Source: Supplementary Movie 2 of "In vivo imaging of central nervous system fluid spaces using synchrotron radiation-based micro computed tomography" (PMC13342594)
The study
The authors develop fast synchrotron X-ray micro-CT of the whole brain in living, anaesthetised mice, and use it to image cerebrospinal fluid (CSF) spaces, solute distribution and tissue motion.

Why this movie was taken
It is part of the mapping of contrast agent in the cranial CSF space over time. One 12-week-old female C57BL/6J mouse, under injected anaesthesia, has a plastic cannula implanted in the right lateral ventricle. A barium nanoparticle contrast agent (480 mg Ba/ml) is infused at 0.2 µl/min for the first 5 min (1 µl in total), then infusion stops. Each frame is one reconstructed coronal slice through the infusion site, aligned to the first time point. Grey level reports X-ray attenuation: bone and barium appear brighter. There is a single panel with a printed clock; 100 scans, one every 30 s (each takes 10 s), from 0 to 49.5 min. Voxel size 6.45 µm; the scale bar length is not given in the text available.

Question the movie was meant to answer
Where in this plane does contrast agent appear during and after infusion, and how does its amount at each place change with time?

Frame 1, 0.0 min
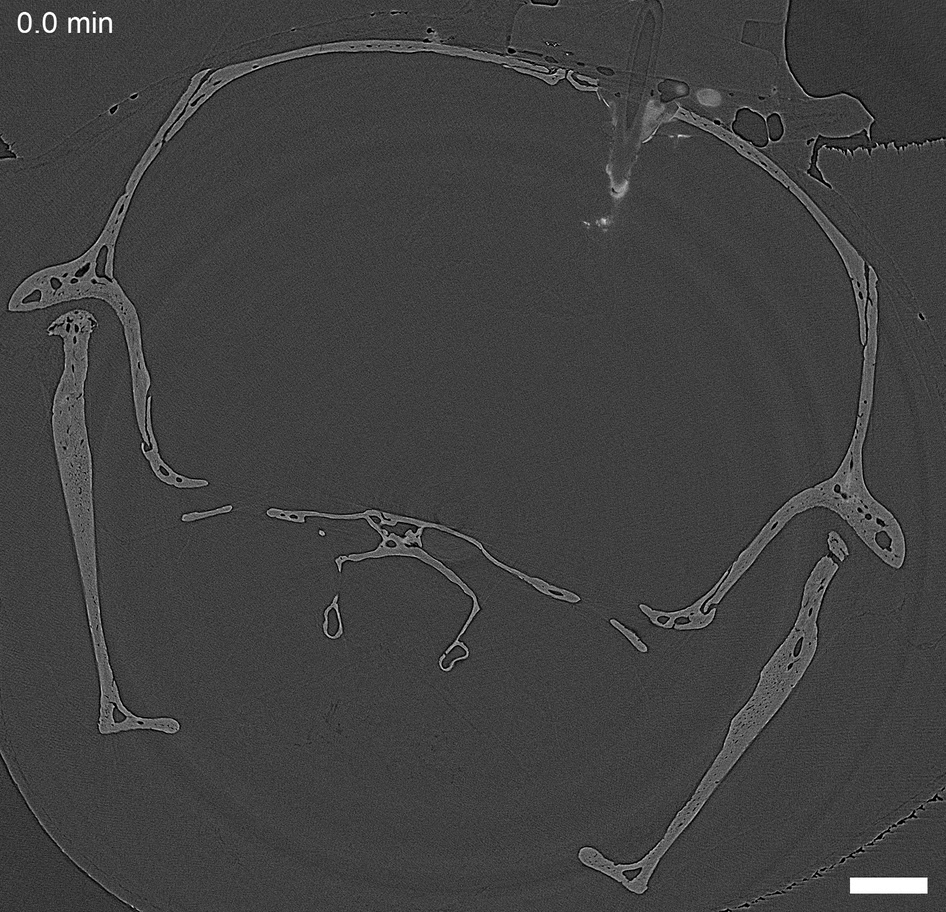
The system is the CSF circulation of a living mouse brain, cut coronally through the skull vault, the skull base and the two sides of the lower jaw. In mice generally, the choroid plexus secretes CSF into the ventricles, from which it passes through the interventricular foramina, third ventricle and aqueduct to the fourth ventricle and the subarachnoid space. Cardiac and respiratory pulsations and ciliated ependyma help stir it. Brain tissue and CSF attenuate X-rays almost equally, so the ventricles are hidden inside a uniform grey brain. Barium nanoparticles should reveal whichever fluid space they enter, and probably stay largely outside the tissue because of their size. The 0.2 µl/min infusion is comparable to published CSF production rates in mice, so it may itself drive flow while it runs.

At time zero, the cannula crosses the opened skull and cortex, and dense material already lines its track and caps its tip. A few dense specks lie just deeper and toward the midline, where the lateral ventricle is expected. These are probably barium that escaped during priming or placement, though bone fragments or implant material could contribute, especially near the skull. No filled ventricle is outlined, and the opposite hemisphere, midline and skull base show no obvious agent, so distribution has barely begun.

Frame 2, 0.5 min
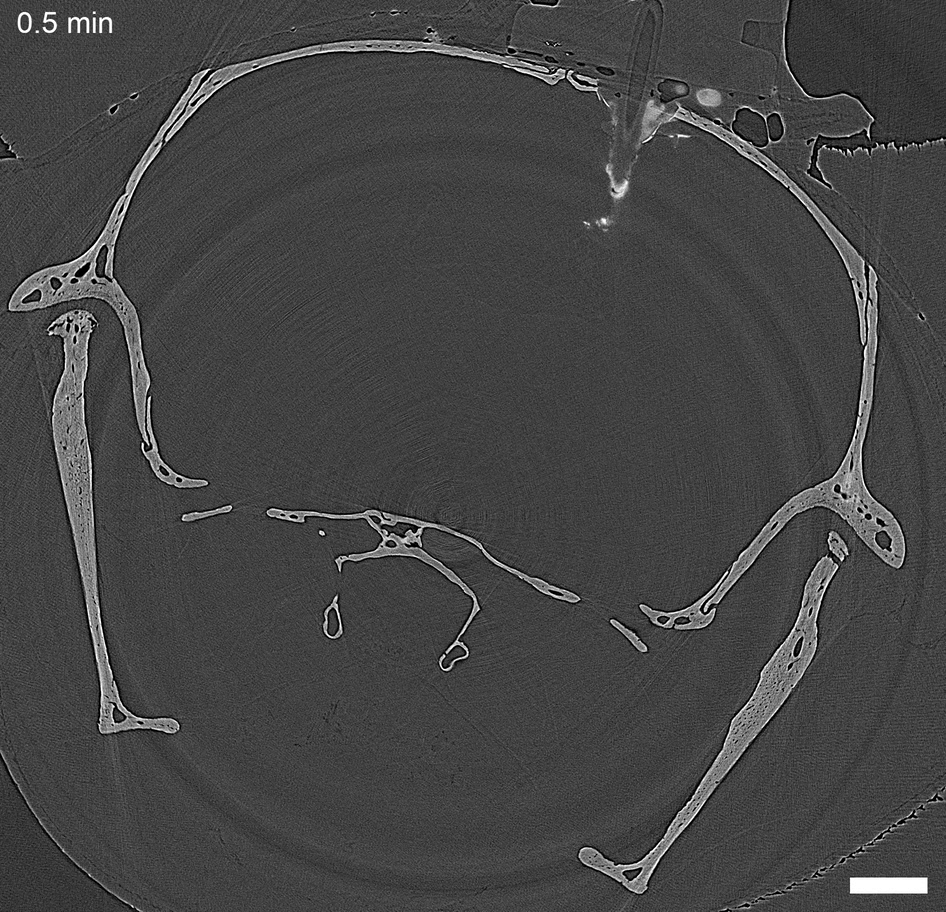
The CSF spaces in this plane have not visibly taken up new agent during the first half minute. The dense deposits along the cannula track, at its tip and in the specks deeper toward the midline keep their shape and position. They look slightly brighter, but so does the skull, and faint rings now cross the whole head, so this is a scan-to-scan difference in the image rather than barium arriving.

At 0.2 µl/min, at most about 0.1 µl should have been delivered, a small volume compared with the few microlitres usually estimated for the mouse ventricles. Compliance in the tubing and cannula may be delaying even that, or some agent may have left this thin slice along the ventricle's front-to-back axis. The unchanged specks fit material that was already lodged there, either agent trapped against tissue or debris from implantation, rather than a freely mixing CSF pool.

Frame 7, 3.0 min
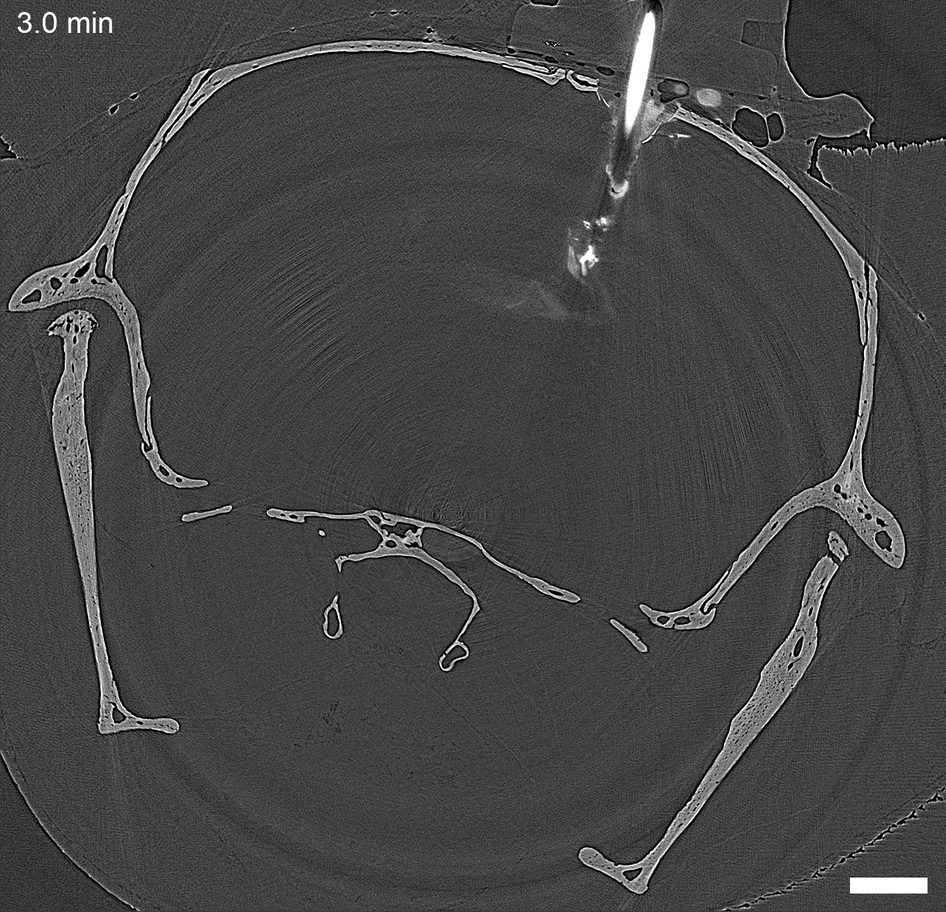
The infused barium has entered the CSF spaces on the injected side and is already spreading toward the midline. The first sign is small: by 1.0 min the deposits near the cannula's deep end become denser while the skull stays constant, so a little agent was probably pushed out ahead of the main column. The cannula lumen in this plane stays empty at 1.0 min and is densely filled by 1.5 min, supporting the earlier idea of a delivery delay. By 2.0 min a dense, branched patch appears below the cannula, probably in the lateral ventricle. By 2.5 min agent lines a narrow space on its medial side, and a much fainter sheet emerges deeper, reaching about the midline by 3.0 min.

Agent about 110 nm across, as reported for a similar nanoparticle product (PMC3184160), would diffuse only tens of micrometres in a minute, so injection-driven bulk flow, with pulsatile mixing and perhaps sinking of the heavy suspension, must dominate. The faint sheet implies diluted agent or a thin fluid layer, possibly the dorsal third ventricle or the cleft above the thalamus; choroid plexus may shape the branched patch. The specks have not moved, consistent with material lodged in tissue. The dark bands beside dense barium are reconstruction artefacts, not cleared fluid.

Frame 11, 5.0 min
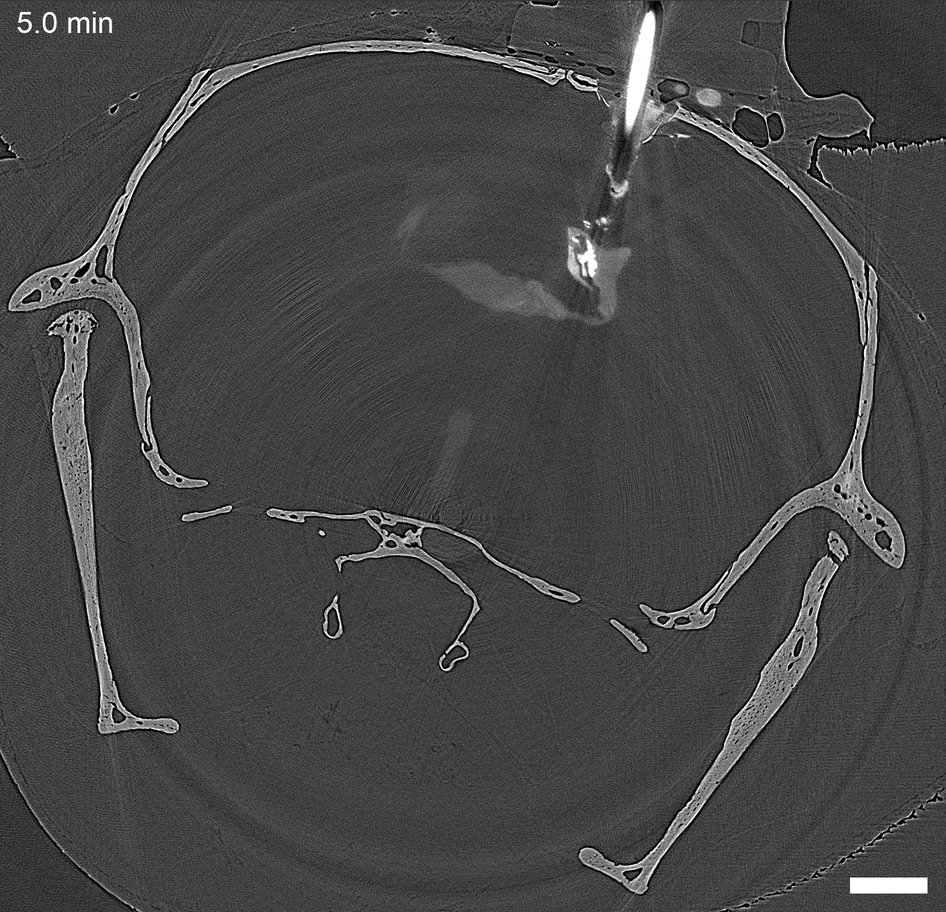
The injected barium is now marking a connected ventricular system rather than a local pool. The lateral ventricle on the cannula side fills along its lateral wall, and its outline joins the sheet below, which broadens and becomes more even as agent mixes in. That sheet crosses the midline almost symmetrically, which favours the dorsal third ventricle and interventricular foramina.

From about 3.5 min, and clearly by 4.0, two new compartments appear and keep brightening. One is a faint patch mirroring the injected ventricle, probably the opposite lateral ventricle. The other is a narrow midline band above the skull base, probably the ventral third ventricle. The unfilled gap above that band fits the interthalamic adhesion, with agent reaching it around the adhesion, outside this slice.

Entry into the opposite ventricle runs against its normal outflow, so infusion pressure, pulsatile exchange or sinking of dense agent probably carries it. The subarachnoid space shows no obvious agent here.

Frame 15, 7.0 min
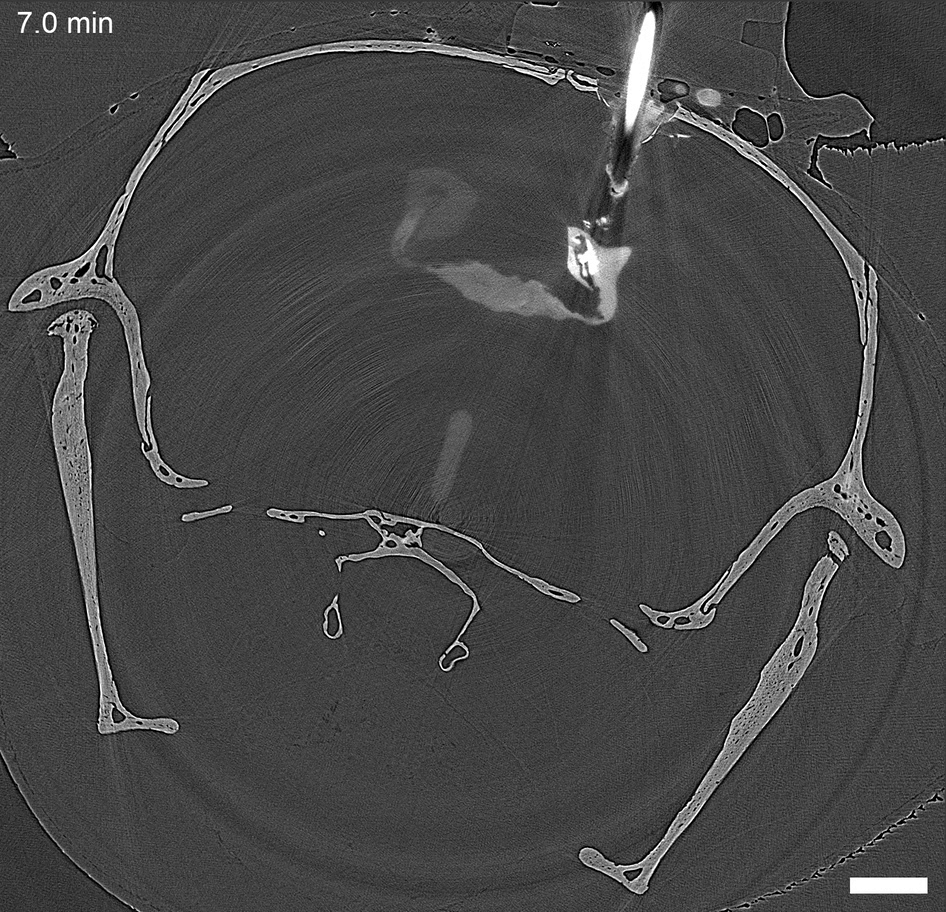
The ventricles keep passing barium to the far side although the programmed infusion ended at about 5 min. The opposite lateral ventricle shows this best. Its lateral limb brightens first, a thin curved link to the midline sheet becomes clearer from 5.5 min, and its broader dorsal and medial part emerges at 6.0 and sharpens by 7.0. The two sides now form near mirror images, which strengthens the case for a route through the foramina and dorsal third ventricle. Each ventricle seems to curl around unfilled tissue, probably fornix or fimbria. A darker inclusion in the far ventricle could be choroid plexus or CSF not yet mixed.

The injected ventricle, midline sheet and ventral third ventricle also brighten, so agent is still arriving in this plane. Pressure relaxing in the tubing, or pulsatile mixing from denser pools outside the slice, could supply it. The subarachnoid space here still shows no obvious agent.

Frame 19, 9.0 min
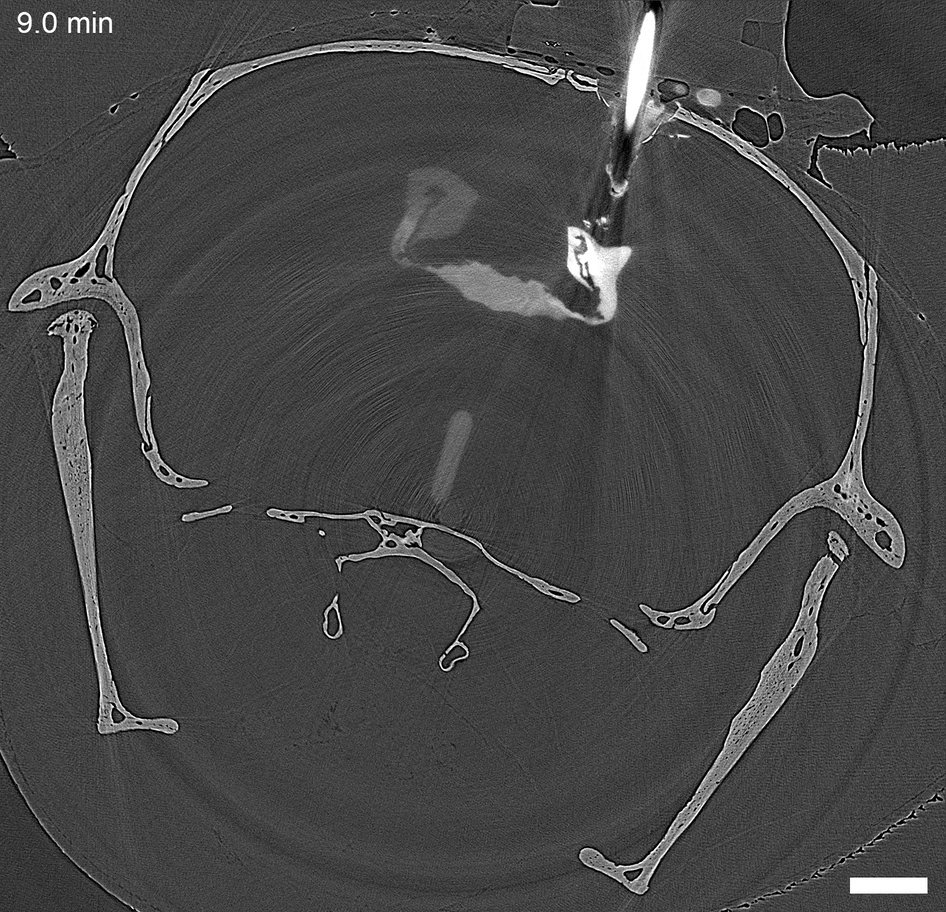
The injected lateral ventricle is still gaining barium 2 to 4 minutes after the programmed stop. Its lateral limb brightens with every scan and by 9.0 min approaches the dense patch beneath the cannula. The ventricle's outline barely changes, so concentration is rising in a fixed space, with no visible ventricular swelling. Residual pressure in the tubing could still be pushing agent out, or denser agent could be mixing back from in front of or behind this slice; one plane cannot separate these.

The dorsal third ventricle, ventral third ventricle and opposite lateral ventricle gain agent more slowly, so the difference between the injected ventricle and the rest widens. The narrow neck to the midline probably limits exchange, while fresh CSF may dilute what passes. In the far ventricle, the dark inclusion keeps its place as its surroundings brighten, favouring choroid plexus over unmixed CSF. Similar unfilled folds persist on the injected side. No subarachnoid filling is evident here.

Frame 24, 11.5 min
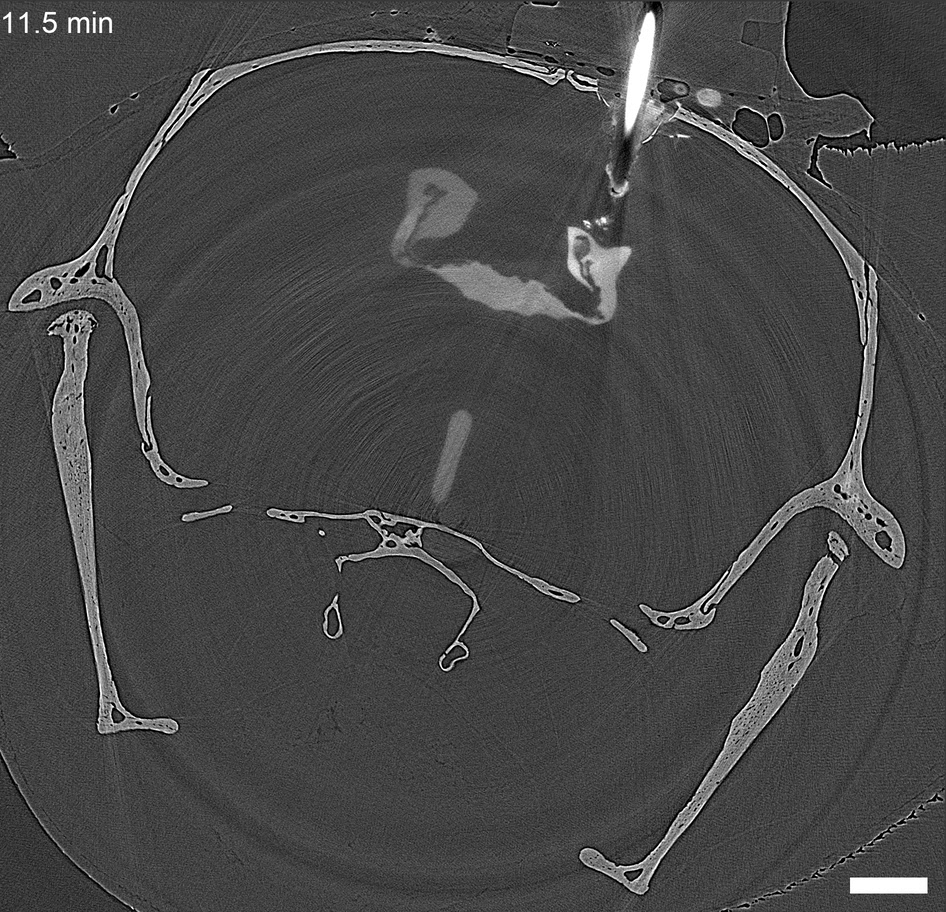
The ventricular system has switched from loading to redistribution: the injected lateral ventricle is now losing barium while the opposite one keeps gaining it. The dense pool below the cannula fades scan by scan from about 9.5 min and evens out with the lateral limb, narrowing the left-right difference that had been widening. The dorsal third ventricle changes little, while the ventral third gains about a third more agent, nearly keeping pace with the far ventricle, as expected for spaces still being supplied.

The turn is abrupt, so delivery has probably stopped. The lumen in this plane stays full, but in the companion projection movie of the same animal the deep end of the dense column starts to withdraw from the brain at about 10 min. The cannula may therefore have changed from a source into a small outlet for CSF. Pulsatile exchange, newly secreted CSF and settling of the heavy suspension could also thin the pool.

As the agent thins, an unfilled fold with a rounded end stands out in the injected ventricle, resembling the stalked inclusion opposite. That pairing strengthens the choroid plexus reading. The specks remain dense, so they are not exchanging freely with this CSF.

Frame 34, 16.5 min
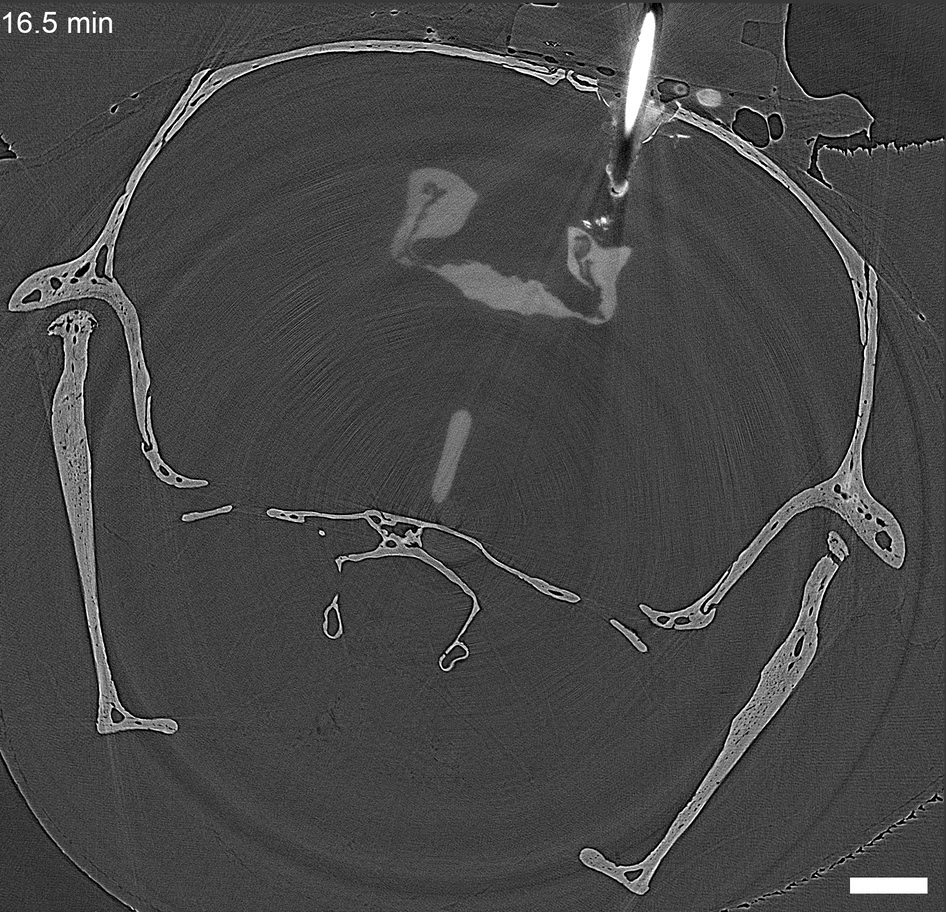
The ventricles in this plane are evening out their barium. The injected lateral ventricle loses agent fastest at first, then more slowly as its level approaches that of the dorsal third ventricle, which itself dims by about a fifth. The opposite lateral ventricle and ventral third ventricle hold roughly steady after small further gains to about 14 min, so by 16.5 min the spaces differ only modestly.

Simple washout by new CSF should dilute the far ventricle too, unless agent keeps reaching it. Its steady level therefore suggests continued exchange through the foramina, probably pulsatile, roughly balancing its own dilution. Diffusion of nanoparticles over these distances would be much too slow. Net loss toward the aqueduct probably contributes, but that route lies outside this slice.

The presumed choroid plexus folds keep their shape. The injected limb and the ventral third ventricle become slightly narrower, by 5 to 10%, as if the ventricles were relaxing after the infusion or losing fluid up the cannula. Their edges stay sharp with no halo in surrounding brain, so any passage across the ependyma is below detection. A very faint compact trace may be starting at the base of the brain on the injected side, but streaks from the dense cannula cross that region and it is not yet secure.

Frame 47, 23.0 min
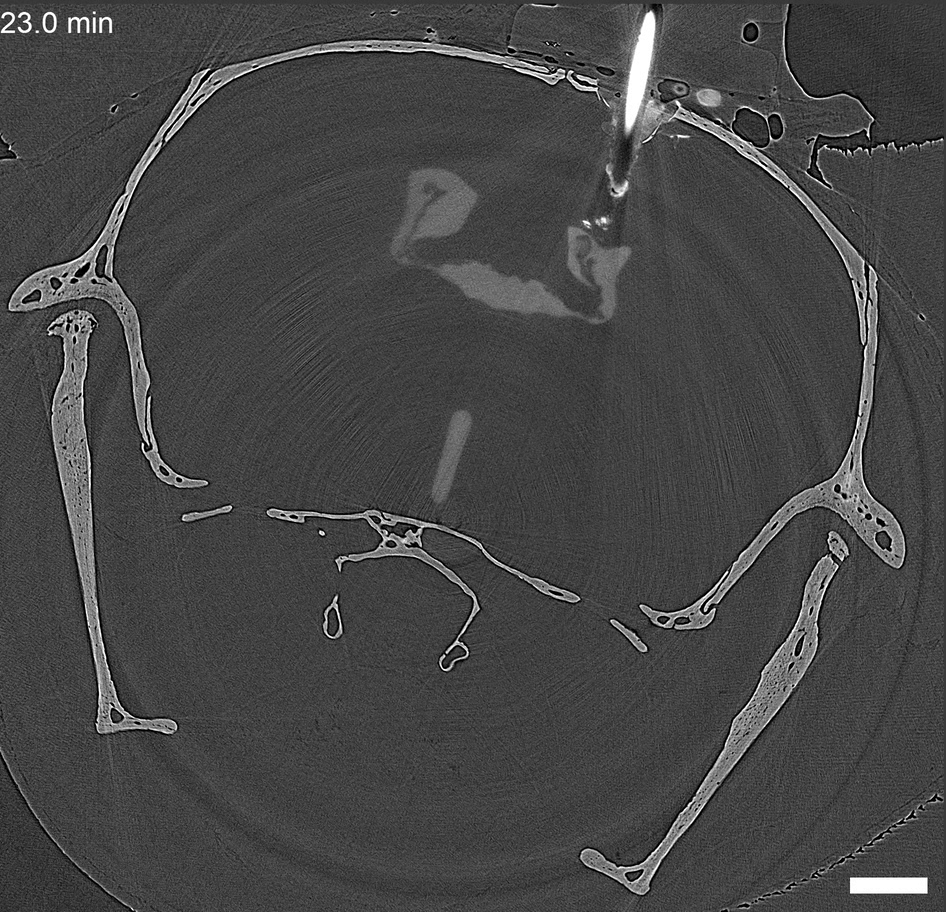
The ventricular system has moved from evening out its barium to slowly losing it everywhere in this plane. Both lateral ventricles and the dorsal and ventral third ventricles lose roughly a fifth to a third of their signal, while bone and surrounding brain keep their brightness, so this is real dilution. The injected side no longer stands out clearly. The balance suggested earlier for the far ventricle and ventral third ventricle was therefore temporary: with little excess left to exchange, supply no longer offsets loss.

The pace fits CSF turnover. In mice, secretion of roughly 0.1 µl/min into a few microlitres would replace ventricular fluid over tens of minutes, though anaesthesia may alter that rate. Newly secreted CSF probably dilutes the agent and carries it toward the aqueduct, with settling or loss up the cannula as alternatives.

Some tracer has probably already left the ventricles. When neighbouring scans are averaged, a faint compact patch lies beneath the brain on the injected side, just above the skull base. It probably marks a basal cistern. After slow ventricular infusion in other mice, tracer reached the basal cisterns within about 15 minutes (PMC8855808). The ventricles narrow slightly again, with no halo in adjacent brain, so drainage by CSF seems likelier than passage across ependyma.

